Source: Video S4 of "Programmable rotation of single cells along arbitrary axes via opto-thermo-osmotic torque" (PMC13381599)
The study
The authors use shaped laser light to control the orientation of single cells and particles without touching them. On their usual substrate, glass with BSA-coated gold nano-islands, the laser heats the gold and drives fluid flow along the surface; light can also exert optical forces directly. They test what each contributes.

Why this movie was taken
It is a control. A single ellipsoidal yeast cell (Saccharomyces cerevisiae, from active dry yeast) is on bare glass, without the gold heating layer, under the same half-ring 660 nm laser pattern used on the gold substrate. Single panel, transmitted-light view through a 60x oil objective; no fluorescent marker, so light and dark are optical contrast only. In the other experiments cells are in water with 5% PEG in a 120 µm deep chamber; this is not restated for the control. No scale bar or clock is printed, and frame interval and laser switch-on time are not given; the authors' model ellipsoid is 2.45 µm (major) by 1.7 µm (minor).

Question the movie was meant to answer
What, if anything, happens to the cell's orientation over time under half-ring light when the gold layer is absent?

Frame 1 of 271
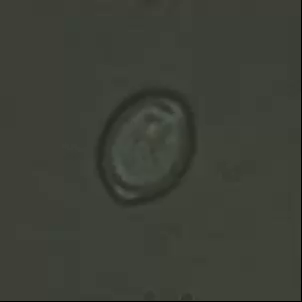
A single budding yeast cell rests on or near bare glass, enclosed by a stiff wall of glucan, mannoprotein and a little chitin that holds its ellipsoidal shape. Yeast has no flagella and cannot swim or crawl, so any turning must come from outside: Brownian torque, fluid flow, or light bending through a body with a higher refractive index than water. Because the cell is elongated, uneven light can in principle twist it as well as push it. Without gold there is little to absorb the 660 nm light, so heat-driven surface flow should be largely removed, and this control asks whether optical forces alone can reorient the cell.

At the start the cell lies with its long axis close to the image plane, since its outline is clearly oval, and one end is slightly more pointed, perhaps an old bud or birth scar. No bud is visible. The bright oval interior inside a dark rim is mostly the refractile cell acting as a small lens, so it need not be a vacuole; small dark and bright granules lie toward the blunter end, but without a marker these organelles cannot be named. That asymmetry, with the tapered end, gives natural landmarks for following rotation. No laser pattern is evident, so whether it is already on is unknown.

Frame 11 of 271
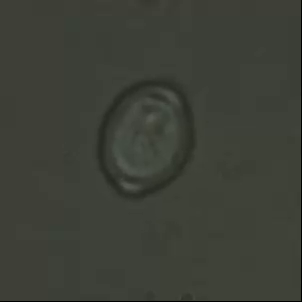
The yeast cell is free enough to be jostled, but it has not clearly reoriented. It turns by only a few degrees in the plane, with the tapered end and the granule cluster swinging together, so the whole walled body rotates rigidly rather than its contents rearranging. It also moves by less than a tenth of its length toward its blunter end, mostly in the middle of this interval, and drifts sideways and back. Faint marks around it stay put, so the cell moves relative to its surroundings and is not firmly stuck to the glass.

The back-and-forth sideways motion fits Brownian jostling, while the small turn and net shift could also come from a weak optical push or residual flow. Such a short stretch cannot separate these. The oval outline and granule pattern are nearly unchanged, which argues against much tipping or rolling about the long axis. A light-driven torque should show up as turning that continues in one direction or settles at a fixed angle.

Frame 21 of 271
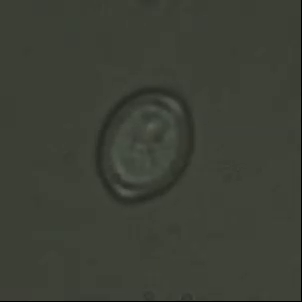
The yeast cell is still being jostled rather than steered: it reverses its earlier shift, moving back by roughly one-twentieth of its length toward its tapered end, mostly in the middle of the interval, then nearly stops. The marks near the bottom edge stay in place, so the cell itself moved. A reversal like this weakens the idea of a steady push from light or residual flow and fits Brownian motion better, although a weak optical force that varies across the pattern could also produce it.

The long axis turns only about four degrees clockwise, giving back part of the earlier turn, too little to show a sustained torque. The wall and granule cluster move together, so rotation remains rigid. A small dark spot that becomes clearer beside the tapered end is a fixed mark on the glass or optics; it sharpens together with other marks away from the cell, so neither it nor the sharper bands at the cell's ends is evidence of roll or granule movement. The oval outline is almost unchanged, so the cell has not tipped.

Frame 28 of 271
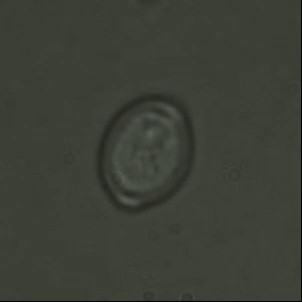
The yeast cell is still wandering rather than settling. It stays almost still at first, then slides toward its tapered end by about 6% of its length, mostly in the last few frames, while the surrounding marks stay put. The long axis also turns roughly 4 degrees counterclockwise, opposite to the previous turn, with wall, end bands and bright granule swinging together. Stop-and-go movement with a reversed turn fits Brownian jostling of a free, rigid body, though a weak optical force cannot be excluded, and the continued slide toward the tapered end is worth following for drift.

The cell slides past the fixed mark beside its tapered end, which confirms that it is not stuck to the glass. Contrast among the central granules shifts slightly, but fixed marks outside the cell also gain contrast over these frames, so this need not be organelle movement or roll. The preserved oval outline argues against marked tipping.

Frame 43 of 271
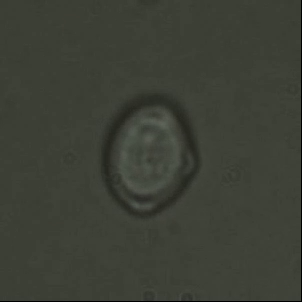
The yeast cell now appears to be turning in three dimensions, not just being jostled in the plane. From about the middle of the interval, a small cone-shaped bump with a bright interior comes into profile on one flank, and the dark outline broadens. The most likely reading is that the rigid cell is rolling about its long axis, with some tilt or change of height, exposing a feature that had faced toward or away from the viewer. The bump could be a bud scar, a birth scar or a very small bud. New bud growth normally takes many minutes, so emergence at this pace is unlikely, although the frame interval is unknown.

The long axis also swings about 15 degrees counterclockwise, continuing the previous turn; some of that may be apparent, caused by the roll. At the same time the cell's wandering narrows: its centre had ranged over more than a tenth of its length, but now stays within about 3%. Tighter confinement together with turning in one direction is what capture by light would produce, so an optical torque becomes more plausible, but settling against the glass and Brownian rotation are not excluded. The bump is now the best landmark for following roll.

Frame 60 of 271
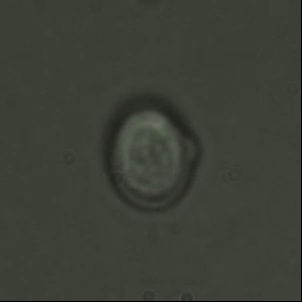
The yeast cell keeps turning counterclockwise for a third consecutive interval, now with probable tipping of its long axis. The long axis swings roughly 17 degrees and the flank bump moves the same way around the cell, so this is real rotation, not just an apparent shift caused by roll. The turn comes in steps: about 10 degrees at first, a brief reversal of a few degrees, then a steady swing through the second half, with little net displacement. Persistent direction strengthens the case for a weak optical torque, while the brief reversal shows that Brownian jostling still acts on the cell.

From about the middle of the interval the pointed end rounds off and its bright crescent fades, while the dark border at the opposite end thickens and the outline shortens by about 4%. One end has probably risen relative to the other, though a height change could contribute. The bump stays in profile without clearly growing, which suggests little further roll and favours a scar or pre-existing small bud over active budding.

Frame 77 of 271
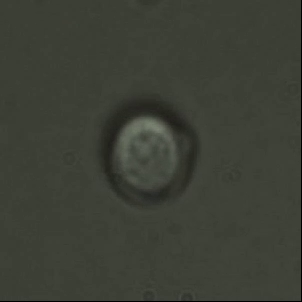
The yeast cell is now mainly tipping its long axis out of the image plane, continuing the tilt suspected earlier. It changes little at first. Then the remaining bright crescent at the tapered end breaks up and disappears, and the projected outline shortens by about a tenth while its width does not shrink at all, so the cell looks rounder. Nearby marks on the glass stay about as sharp, so this is the cell's own movement rather than a focus shift. A walled cell would not shorten like this on its own, and the flank bump blurs and flattens along with the tilt, which fits a rigid body turning and not a growing bud.

In-plane turning has nearly stopped, though it is harder to read on a rounder outline. Rod-shaped bacteria held in a single stationary beam orient along the optical axis (PMC6911073), so a light torque could be starting to stand this cell up. Brownian tipping remains possible; staying upright would favour the optical explanation. Which end is rising is unclear.

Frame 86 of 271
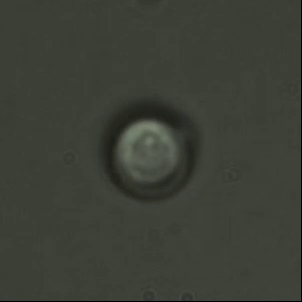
The yeast cell has now tipped almost fully upright, so we are looking nearly down its long axis. Its bright interior, about a fifth longer than wide at the start, shortens steadily to almost a circle while its width hardly changes. That is what a rigid ellipsoid does when it rotates out of the plane; a walled cell rounding up would also have to widen. The tilt is smoother and faster than before, without the earlier pauses, and the cell stays nearly in place.

The flank bump blurs and fades into the dark border as it turns with the body. A bright spot sharpens near the middle of the interior, either a granule brought into line or light focused by the upright cell acting as a small lens.

With no gold to drive heated flow, such directed tipping makes an optical torque more likely, since trapped elongated cells tend to align with the beam. One passage to upright could still be Brownian, so the test is whether the cell now stays there.

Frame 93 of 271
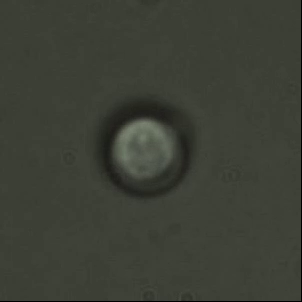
The yeast cell stays upright over this short interval, completing the last of its tipping rather than falling back. Its bright interior remains nearly circular, and the whole dark outline shortens by a few percent along the former long direction. The flank bump, already only a notch in the border, becomes fainter as the body turns. The border is still thicker on one side, with a pale crescent opposite, so the long axis is probably still slightly off vertical.

The bright spot inside the cell dims and spreads while the marks on the glass stay about as sharp. A small further tilt or change in height would move a granule, or the cell's own lens-like focus, out of the image plane. The cell hardly moves at first, then drifts sideways by less than a tenth of its width in the last few frames, so it is not rigidly held in place.

Slowing at upright is what an aligning optical torque would produce, but the hold is too brief to exclude Brownian rotation.

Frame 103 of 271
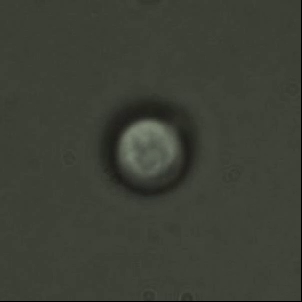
The yeast cell holds its upright pose through a second interval and straightens slightly rather than falling back. The bright interior stays nearly circular and sits more centrally within its dark border, while the pale crescent on one side narrows and darkens. Both changes fit the long axis coming closer to vertical, so the rigid cell is removing some of its remaining tilt.

Inside, the small bright spot fades and, around mid-interval, gives way to dark mottling around a rounded pale patch that then persists. With the long axis pointing toward the viewer, a small tilt or height change brings different organelles into focus, and granules may also be moving within the living cell; the pale patch could be a vacuole, but it is unmarked.

The cell drifts sideways by about 5% of its width past fixed marks on the glass, so it is aligned but not tightly pinned. Lingering upright while still free to move modestly strengthens the case for an optical torque over chance rotation, although settling on one end against the glass could also contribute.

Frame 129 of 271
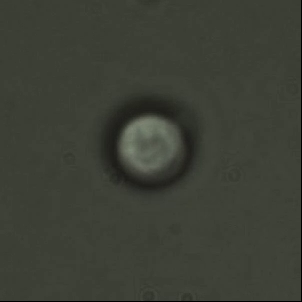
The yeast cell stays upright through this longer interval, showing that the pose is stable and not a moment in a continuing tumble. Within that pose it probably straightens and then relaxes. Over the first third the interior contracts and brightens while the pale crescent almost closes, as expected if the long axis comes nearest to vertical; in the second half the interior grows and dims again, and the crescent reopens on one side. A change in height above the glass could produce part of this, since the whole cell acts as a lens.

The cell also shows no clear spin about its now-vertical long axis, because the paler gap in its border and the dark central mottling keep roughly the same bearing. The rounded pale patch is clearest while the crescent is nearly closed and then blurs into the mottling, so tilt or height probably decides much of what is in focus.

The cell wavers slightly, then shifts by about 4% of its width in the last third, uncovering more of a fixed mark at its edge. Small wandering with a held orientation fits a restoring optical torque that limits tilt while Brownian motion continues, although sticking by one end could also help.

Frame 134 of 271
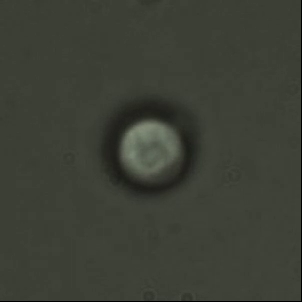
The yeast cell keeps its upright pose while being nudged about, so its orientation is more constrained than its position. Over these few frames it jumps about 2% of its width to one side and comes straight back, while also moving stepwise in a perpendicular direction, for a net shift of about 3 to 4% of its width. The movement carries its dark border back over the fixed mark it had partly uncovered, so this cell is wandering around a location rather than drifting away. That fits Brownian motion in a weak optical trap, and it makes firm sticking by one end less likely, though loose contact with the glass remains possible.

The bright interior stays nearly circular but its area becomes a few percent smaller inside an almost unchanged outline. A slight change in height or tilt would do this to the cell's lens-like focus; the stiff wall makes real shrinkage unlikely. The central mottling looks a little more ring-like, too subtly to assign to organelle movement, and its bearing shows no clear spin.

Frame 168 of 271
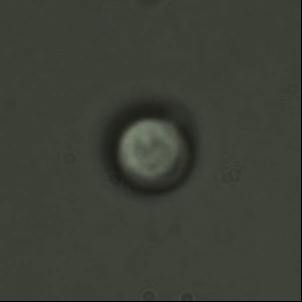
The yeast cell remains upright through its longest interval yet, while wandering and leaning slightly. It shifts sideways by about 3% of its width at once, then crosses back and forth over the same small range several times before ending near where it began. Repeated returns support confinement around one place rather than a steady push, although weak optical trapping and loose contact at the lower end could both limit its movement.

The interior stays nearly circular while the grey crescent on one side widens early, narrows around mid-interval and widens again late on, within an almost unchanged outline. The rigid cell has probably rocked a few degrees from vertical and back without starting to fall. The ring-like central mottling also breaks into darker patches by the end; this could be organelles moving inside the cell, or the small tilt bringing other granules into focus. The cell's landmarks swing by no more than about 10 degrees around its vertical axis, so there is still no sustained spin.

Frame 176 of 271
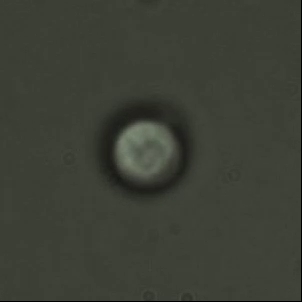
The yeast cell rights itself after its small lean, which is what a restoring torque would do to an elongated body nudged off vertical. The grey crescent along one side narrows and darkens, mostly in the second half, and the interior sits more centrally within a slightly narrower outline. The cell also shifts about 4% of its width away from that side, almost all of it in the last few frames, covering more of the fixed mark at its edge. Lean and position may therefore be coupled, as when a body pivots about a lower end or moves within an uneven light field.

Inside, the dark patches merge into an arc around a rounded pale patch, much like one seen earlier. Its return with straightening suggests that tilt or height partly decides which organelles are in focus, although real organelle movement remains possible. Recovery from the lean favours optical alignment over chance, but standing on one end against the glass could still contribute.

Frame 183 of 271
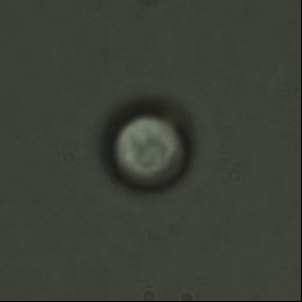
The yeast cell stays upright but probably leans again by a few degrees, so its pose fluctuates around vertical rather than locking there. It is nudged aside at once, comes most of the way back by mid-interval, then slides by about 3 to 4% of its width over the last few frames and is still moving at the end. The grey crescent is at its narrowest and darkest early on, then reopens and swings some 20 degrees around the border, while the bright interior remains nearly circular.

The late slide is again mainly away from the crescent, yet now accompanies a slight lean rather than a straightening. That weakens the earlier suggestion of a simple link between position and tilt. Small nudges with a retained pose fit Brownian motion against a restoring optical torque, though support from the glass remains possible.

The arc around the rounded patch persists at nearly the same bearing, so there is no clear spin; only the direction of lean has shifted. The patch itself darkens, perhaps because tilt or height alters which organelles are in focus.

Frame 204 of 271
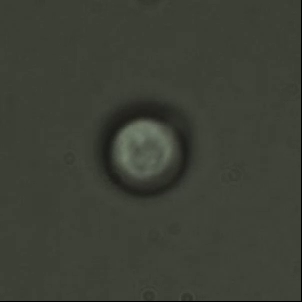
The yeast cell stays upright and keeps hovering around one place, with position fluctuating more than orientation. It moves by about 3 to 4% of its width early on, reverses by about mid-interval, then shifts again in the last few frames, ending about 5% of its width away and over the fixed mark at its edge. Neither the nearly circular interior nor the grey crescent changes enough to show further tipping or straightening.

That the cell makes these excursions without a matching change in lean supports the view that position and tilt are only loosely linked. It fits Brownian motion within a weak restoring optical field, although support from the glass under its lower end remains possible.

The dark arc inside looks more like a closed ring by the end, perhaps from organelle movement or a small height change. The arc and crescent keep their bearing, so the cell still shows no clear spin about its vertical axis.

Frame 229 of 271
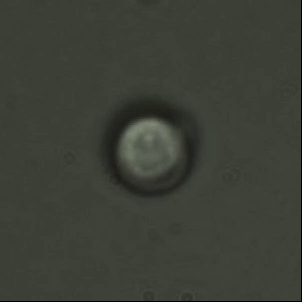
The yeast cell remains upright and wanders back, reversing the excursion that had carried it over the fixed mark at its edge. It darts out and back by about 4% of its width within the first few frames, then in the second half drifts gradually about 3 to 4% to one side, partly uncovering the mark again. This return to earlier positions adds support for a free body jostled by Brownian motion but confined by weak optical trapping, with loose contact at its lower end still possible.

The bright interior stays nearly circular, so the cell is not falling over, but it probably leans, eases and leans again. The crescent is wide and the interior dimmer for most of the first half, the crescent narrows briefly just after mid-interval, and it is widest at the end, when a faint dark line sharpens inside it. The dark border also becomes broader and more diffuse on one shoulder. A few degrees of lean or a small height change would explain both; the shoulder might be the old flank bump edging back into view, but it is too blurred to identify.

The small bright spot near one side of the central ring is clear in both leaning phases and fades between them, at a bearing that wanders by only about 10 degrees, giving no sign of sustained spin.

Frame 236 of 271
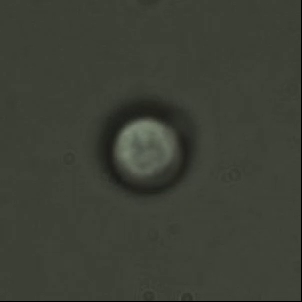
The yeast cell probably straightens by a few degrees after its latest lean, while drifting back toward the fixed mark at its edge. The grey crescent narrows and darkens, most clearly in the last frames, and the faint line that had sharpened inside it fades. The bright interior stays nearly circular. A small height change could contribute, but another correction without falling over fits a torque that keeps returning the long axis toward vertical.

The cell shifts by about 4% of its width, mostly in the first half, partly covering the mark again. This undoes much of its previous excursion, so it is still jostled around one place, whether confined by light, loose contact with the glass, or both.

The bright spot beside the central ring blurs into uneven dark mottling, through either a focus change or organelle movement. The diffuse shoulder keeps its bearing, so there is no clear spin, and it has not resolved into the old bump.

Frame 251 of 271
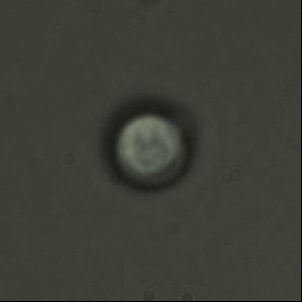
The yeast cell straightens and then leans again while staying upright, so its long axis keeps rocking a few degrees about vertical. Through mid-interval the grey crescent narrows and darkens and the interior brightens slightly and sits more centrally; within a few frames after that the crescent reopens. A height change could contribute, but another recovery and relapse without falling over fits a restoring torque working against Brownian jostling.

Position wanders out and back as well. The cell first edges slightly toward one side as it straightens, then reverses in the second half, ending about 4% of its width from where it began and partly uncovering the fixed mark at its edge once more. The reversal fits weak confinement by light better than residual flow, though loose support from the glass under its lower end is still possible.

The central pattern follows the lean: an arc around a rounded patch appears while the crescent is narrow, and the bright spot beside the central ring becomes distinct again as it reopens. That favours a small tilt or height change over lasting organelle rearrangement, and the steady bearing again shows no spin about the vertical axis.

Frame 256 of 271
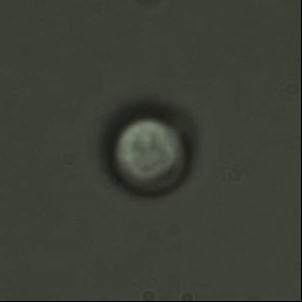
The yeast cell stays upright but probably leans again by a few degrees as it is nudged about 5% of its width, so Brownian jostling continues while the restoring influence still keeps its long axis near vertical. It moves little at first, then shifts mainly in the second half, covering the fixed mark it had just uncovered. That undoes the last excursion and again fits a cell confined around one place rather than carried by steady flow.

From about mid-interval the interior's edge flattens beside the grey crescent, which widens slightly and gains a dark patch within it. The rest of the interior stays nearly round, so this is at most a small tilt or height change that alters how the rigid cell refracts light.

The bright spot between the two central dark patches keeps its bearing, so there is still no spin about the vertical axis. Loose support from the glass remains possible.

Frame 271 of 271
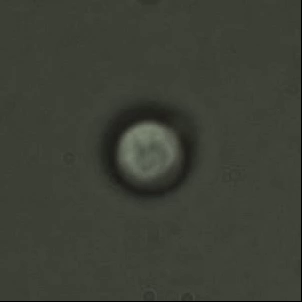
The yeast cell ends the movie still upright, and it probably corrects its latest lean by a few degrees. The flattened edge of its interior becomes rounder and more central, while the grey crescent narrows and darkens, almost entirely in the last few frames. First the cell shifts by about 3 to 4% of its width, partly uncovering the fixed mark at its edge, then returns and covers it again. The bright spot between the central dark patches blurs at the end, probably through a small tilt or height change, with no sign of sustained spin.

Over the whole movie, the cell goes from lying flat to standing on end, then stays there despite repeated small leans and sideways excursions. Without gold heating, this fits optical torque aligning the long axis with the beam, with no lasting in-plane heading. Support from the glass may help hold it, and without a laser-off comparison or known switch-on time, the movie alone cannot prove that light caused the turn.

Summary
A yeast cell cannot swim, and its stiff wall makes it turn as a rigid ellipsoid, so outside forces set its orientation. On bare glass, with little heated flow expected, the candidates are optical force, Brownian motion and contact with the glass. No clock is shown, so times are frame numbers. In frames 1–28 the cell lies flat, its centre wandering over about a tenth of its length and its long axis turning by only a few degrees in either direction. From about frame 29 the wandering narrows to a few percent and a steady turn begins: by frame 43 it has probably rolled, bringing a flank bump into profile, and by about frame 65 its long axis has swung some 35 degrees counterclockwise in the plane. From about frame 50 to frame 93 it tips out of the plane: the outline shortens along the former long axis, without narrowing, until the bright interior is nearly circular. Slight further straightening or a height change follows to about frame 118. It stays upright to frame 271, jittering by one or two percent of its width around one place and rocking through probable leans of a few degrees that it recovers from. This fits a restoring optical torque working against Brownian jostling, perhaps with adhesion to the glass.

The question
Without gold, the cell does not keep its flat pose or settle at a lasting in-plane heading; it turns on end and stays there. The movie answers what happened to this cell clearly, but why it happened only partly. Frame 1 shows the oval, flat cell, frame 60 the turned cell starting to tip, frame 86 the near-circular end-on view, and frames 129, 204 and 271 the retained upright pose. Optical alignment with the beam is the likeliest cause. Judged from the cell's own sideways jitter, Brownian rotation should turn it by only about 5–10 degrees in the time it took to tip, and it then stays upright for about 180 frames. In the companion movie of a yeast cell being rotated (Video S2), the end-on view lasts only a few frames each turn. Rod-shaped bacteria in a single stationary beam also orient along the optical axis (PMC6911073). Simply resting on the glass should favour lying flat, so glass could hold the cell upright only by sticking, and its sideways jitter argues against a firm bond. However, the laser pattern and switch-on are not visible, there is no laser-off comparison and only one cell is shown. The start of confinement and turning near frame 29 could mark capture by the light, but nothing in the movie reports it.

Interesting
First, the flank bump (frames 43–77) may be a bud scar, birth scar or very small pre-existing bud. It did not clearly grow, so active budding is unlikely; confidence in its identity is low. Calcofluor or wheat germ agglutinin staining would reveal scar chitin. Comparing bumped and smooth cells would test whether it influences alignment.

Second, the central mottling changes between patches, arcs and rings while the cell is upright. The pattern follows the lean: an arc around a rounded patch appears when the grey crescent is narrow (around frames 110, 178 and 244), and a bright spot stands out when it is wide (around frames 217 and 229). Small tilts or height changes therefore probably explain most of it, but organelles may also move. Confidence is moderate. Vacuole dye, a viability stain and z-stacks, compared with killed cells, would separate these.

Third, the upright cell does not spin: its internal landmarks stay within about 12 degrees from frame 103 to 271. The grey crescent, which probably marks the residual lean, stays within one quadrant of the border but swings across much of it. This could mean a loosely preferred lean, set by the half-ring, the cell's uneven shape or glass contact; confidence is good for the absence of spin, low for the cause. Rotating the pattern and using non-stick glass would distinguish them.

